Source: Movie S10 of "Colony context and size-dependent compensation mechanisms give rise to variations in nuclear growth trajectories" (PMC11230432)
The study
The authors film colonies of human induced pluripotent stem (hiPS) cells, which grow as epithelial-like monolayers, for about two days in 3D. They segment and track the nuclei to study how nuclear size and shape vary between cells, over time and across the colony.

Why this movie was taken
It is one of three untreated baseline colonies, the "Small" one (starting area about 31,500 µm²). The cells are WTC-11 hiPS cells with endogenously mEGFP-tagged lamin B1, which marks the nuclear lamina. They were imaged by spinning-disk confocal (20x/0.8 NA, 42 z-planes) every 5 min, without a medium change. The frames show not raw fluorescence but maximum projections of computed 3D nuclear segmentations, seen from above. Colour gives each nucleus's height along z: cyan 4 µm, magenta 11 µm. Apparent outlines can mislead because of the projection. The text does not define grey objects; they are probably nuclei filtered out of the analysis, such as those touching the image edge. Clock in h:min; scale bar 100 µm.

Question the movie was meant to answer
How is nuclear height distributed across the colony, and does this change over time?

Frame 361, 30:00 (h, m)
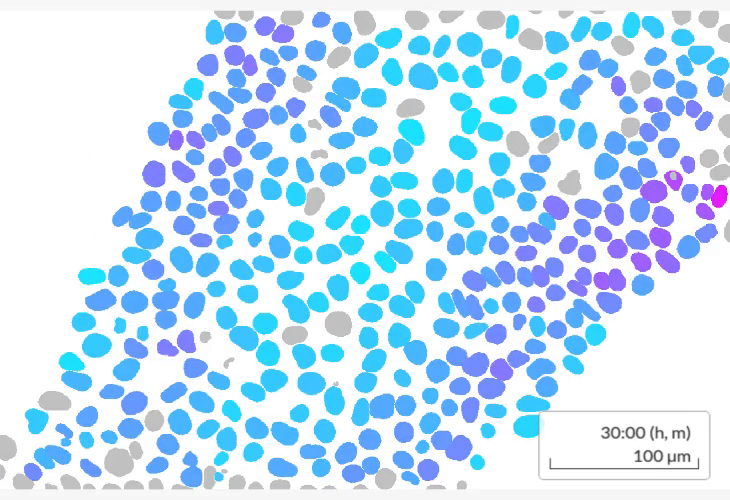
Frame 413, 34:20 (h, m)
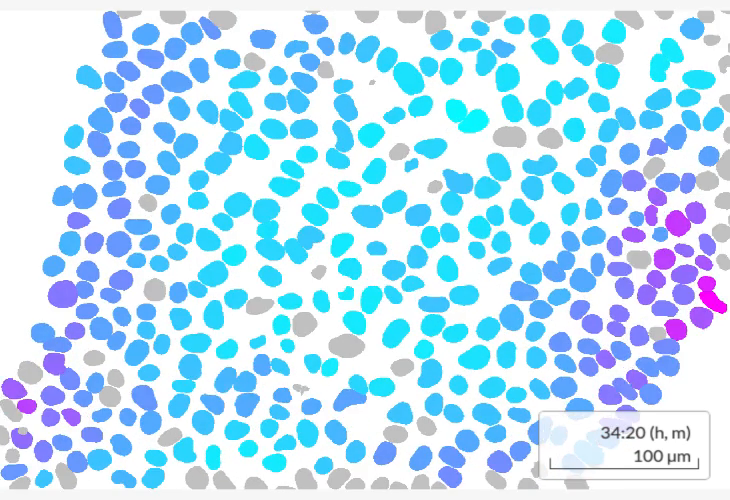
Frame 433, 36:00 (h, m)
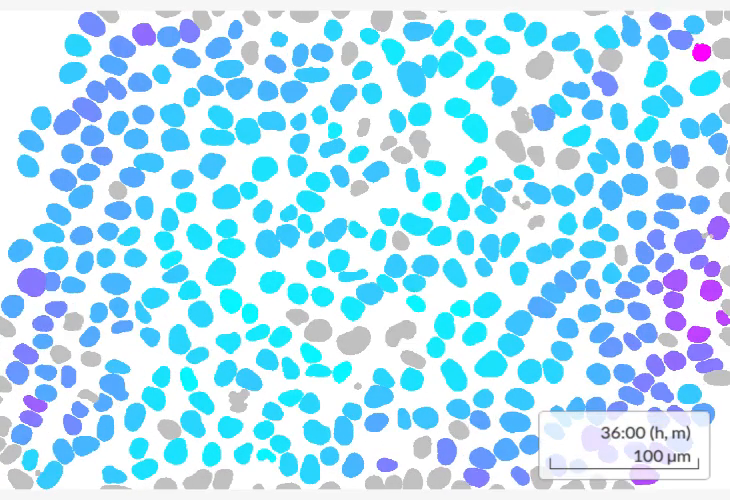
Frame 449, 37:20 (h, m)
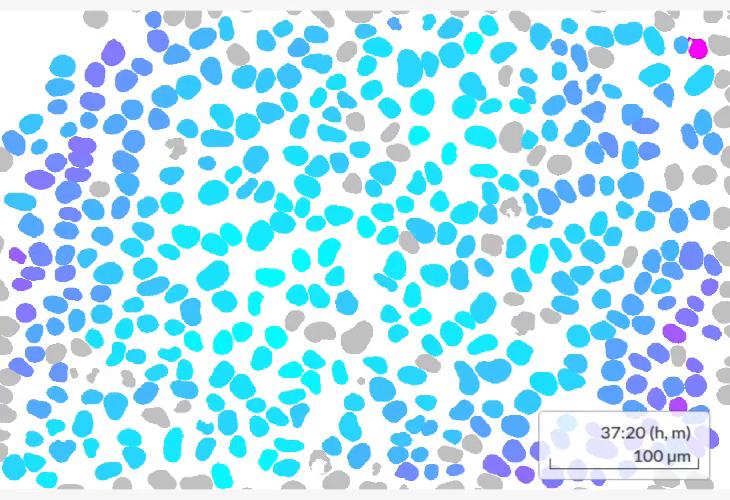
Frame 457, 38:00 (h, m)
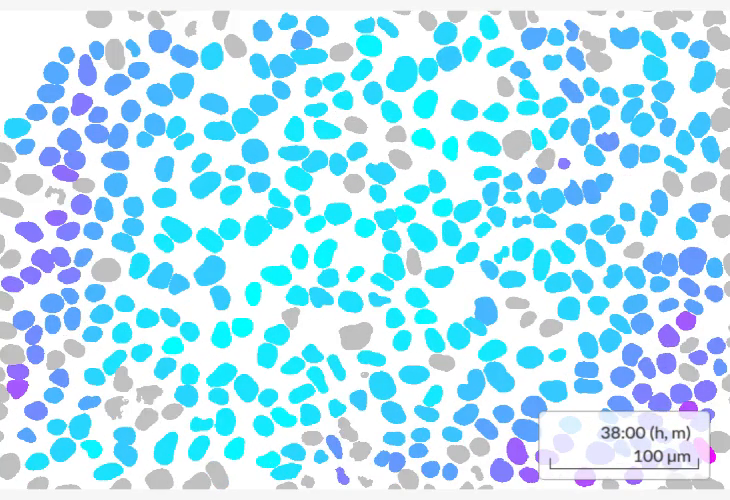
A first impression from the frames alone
The height pattern inverts: the interior becomes flatter than the original free rim. Frames: the first colony has flat rim nuclei and a tall interior. From about 28:00 a low band appears along the middle and widens until the flanks are taller than the centre. The notes put centre nuclei near 4.6 µm by 38:00, below the 5.5-6.5 µm of the first rim. Inference: simple crowding predicts a tall interior in a growing colony, so older interior cells probably change how they spread, adhere or contract, or the flanks crowd later. Ageing medium, light exposure and weaker signal changing the segmentation are alternatives.

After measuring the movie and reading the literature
Growing stem-cell colonies turn flat in the middle
As colonies of human stem cells spread, the nuclei in the middle end up flatter than those nearer the edge, a reversal that the source paper already reports and that mostly matches the cells in the middle becoming less tightly packed.

The reversal is real and already in the source paper. What causes it cannot be tested here: the movies show nuclei only, with no unexposed colony.

In the Small colony the middle begins tallest, 9.8 µm on average against 7.4 µm at the rim. The deepest fifth of nuclei is lower than the flank in 5 of 48 sampled frames before 24 h and in 25 of 26 afterwards. At 34 h the difference is -2.11 µm [-2.41, -1.86] and the interior, 5.0 µm, is below both the early and the current rim. The sign changes at 24-26 h, before the reader's 28 h, and the tall zone is mostly a ring just inside the edge.

The flat-centre state appears in three of three colonies: Medium in 25 of 25 frames after 14 h, Large in 32 of 32 from the first frame. The complete change from a significantly tall centre was seen only in Small. Because Large is reversed when filming starts, hours of light cannot be the cause there, nor can a two-day-old medium. Larger colonies reverse earlier, but area alone does not set the moment: at 80,000-100,000 µm² the mean difference is -0.26, -0.80 and -1.47 µm in Small, Medium and Large.

The paper describes a 'lake' of short nuclei filling the centre, plots the slope crossing zero (Fig. 3C) and links height to density (Figs. 3D, S3B). The reader assumed crowding must make a growing colony tall inside. In these colonies the centre becomes less packed instead. At constant volume, the measured spacing predicts late interior-to-flank height ratios of 0.83, 0.89 and 0.82; observed are 0.79, 0.86 and 0.77. Central thinning is also known in much larger epithelial sheets.

A small shortfall remains in all three. In Medium, with nuclear volume matched, a first test left late interior nuclei 0.84 µm lower than late flank nuclei at the same spacing. Averaging spacing over 40 µm cut this to 0.37 µm and removed the area difference. Much of the first residual was therefore measurement noise. The rest could be adhesion, contraction or remaining error; one colony with volumes cannot decide.

Evidence that does not help my reading: raw signal in Small fell by a quarter by 34 h, so a uniform bias in absolute height is possible, and interior volumes are mixed from frame to frame.

Verdict: confirmed, reported by the authors, mostly explained by packing, with only a weak lead left.

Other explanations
1. Light dose, bleaching or signal loss: unlikely as the cause of the radial reversal (about 5%). Large is reversed at its first frame. Against me: raw Small signal fell 25% (130 to 98) by 34 h, most of it before 24 h while mean height also fell, and at 24 h the left quarter was about 7% dimmer than the middle. But the middle is not dimmer than the sides while it flattens. A slow uniform bias in absolute height is not excluded. The fixed-nucleus control gives 0.11 µm mean height error over 20 frames (Fig. S17), which tests repeatability, not long bleaching.

2. Medium ageing: not sufficient (about 10% as a contributor). Colonies were fed 1-3 h before imaging, yet Large starts reversed. Radial height in the re-fed colony was not seen in the passages read.

3. Flank crowding alone: not supported. In Small the flank falls from 9.1 to 6.8 µm while the interior falls from 10.0 to 5.5 (0 to 32 h).

4. Loss of nuclear volume inside: not supported overall, though mixed frame by frame (20 h: interior 693, flank 756; 16 h: 833 and 780 µm³).

5. Interior cells change spreading, adhesion or contraction independently of packing (the reader's inference): open, about 25%. My first test gave a 0.84 µm residual between late flank and late interior at matched volume and own spacing; with smoothed spacing it shrank to 0.37 µm (6.82, n=132; 6.45, n=284) and projected areas became equal, 132 and 134 µm². So at least half was noise in single-nucleus spacing.

6. Contact with the neighbouring colony in Small: may shape it locally; not tested.

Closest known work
PMC11230432 (source, opened): same observation, named, quantified in three colonies and linked to crowding. Nothing of the observation is left as new.

PMC7498264 (opened): expanding epithelial sheets; initially smaller tissues develop a central minimum of cell density, recapitulated by outward flow plus proliferation. Same kind of central thinning; differs in cell type, millimetre scale and having no nuclear height.

PMC9857087 (opened): mouse epiblast colonies; centre cells sit 1-2 µm off the surface with low traction, but centre nuclei are smaller than peripheral ones. Opposite size pattern.

PMC4585749 (opened): human ES colonies; traction concentrated at the edge; no height reversal in the passages read.

PMC4726213 (abstract only): uniform vertical nuclear shape in monolayers.
PMC12221235 (published version): not available.

Possibly new: only a small height residual after packing is accounted for.

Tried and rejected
First segmentation and six-neighbour spacing replaced in a check. Comparisons after the edge left the field dropped. Withdrawn: reversal at a common colony area. Reduced: the matched-volume residual, from 0.84 to 0.37 µm between late flank and late interior; the early-interior group then had only 16 nucleus-frames in 8 frames. The claim that projected area confirms it is also withdrawn. Not supported as causes: bleaching, volume loss, flank crowding alone. Cannot be run here: unexposed colonies, actin or junction stains, 3D neighbour distances.

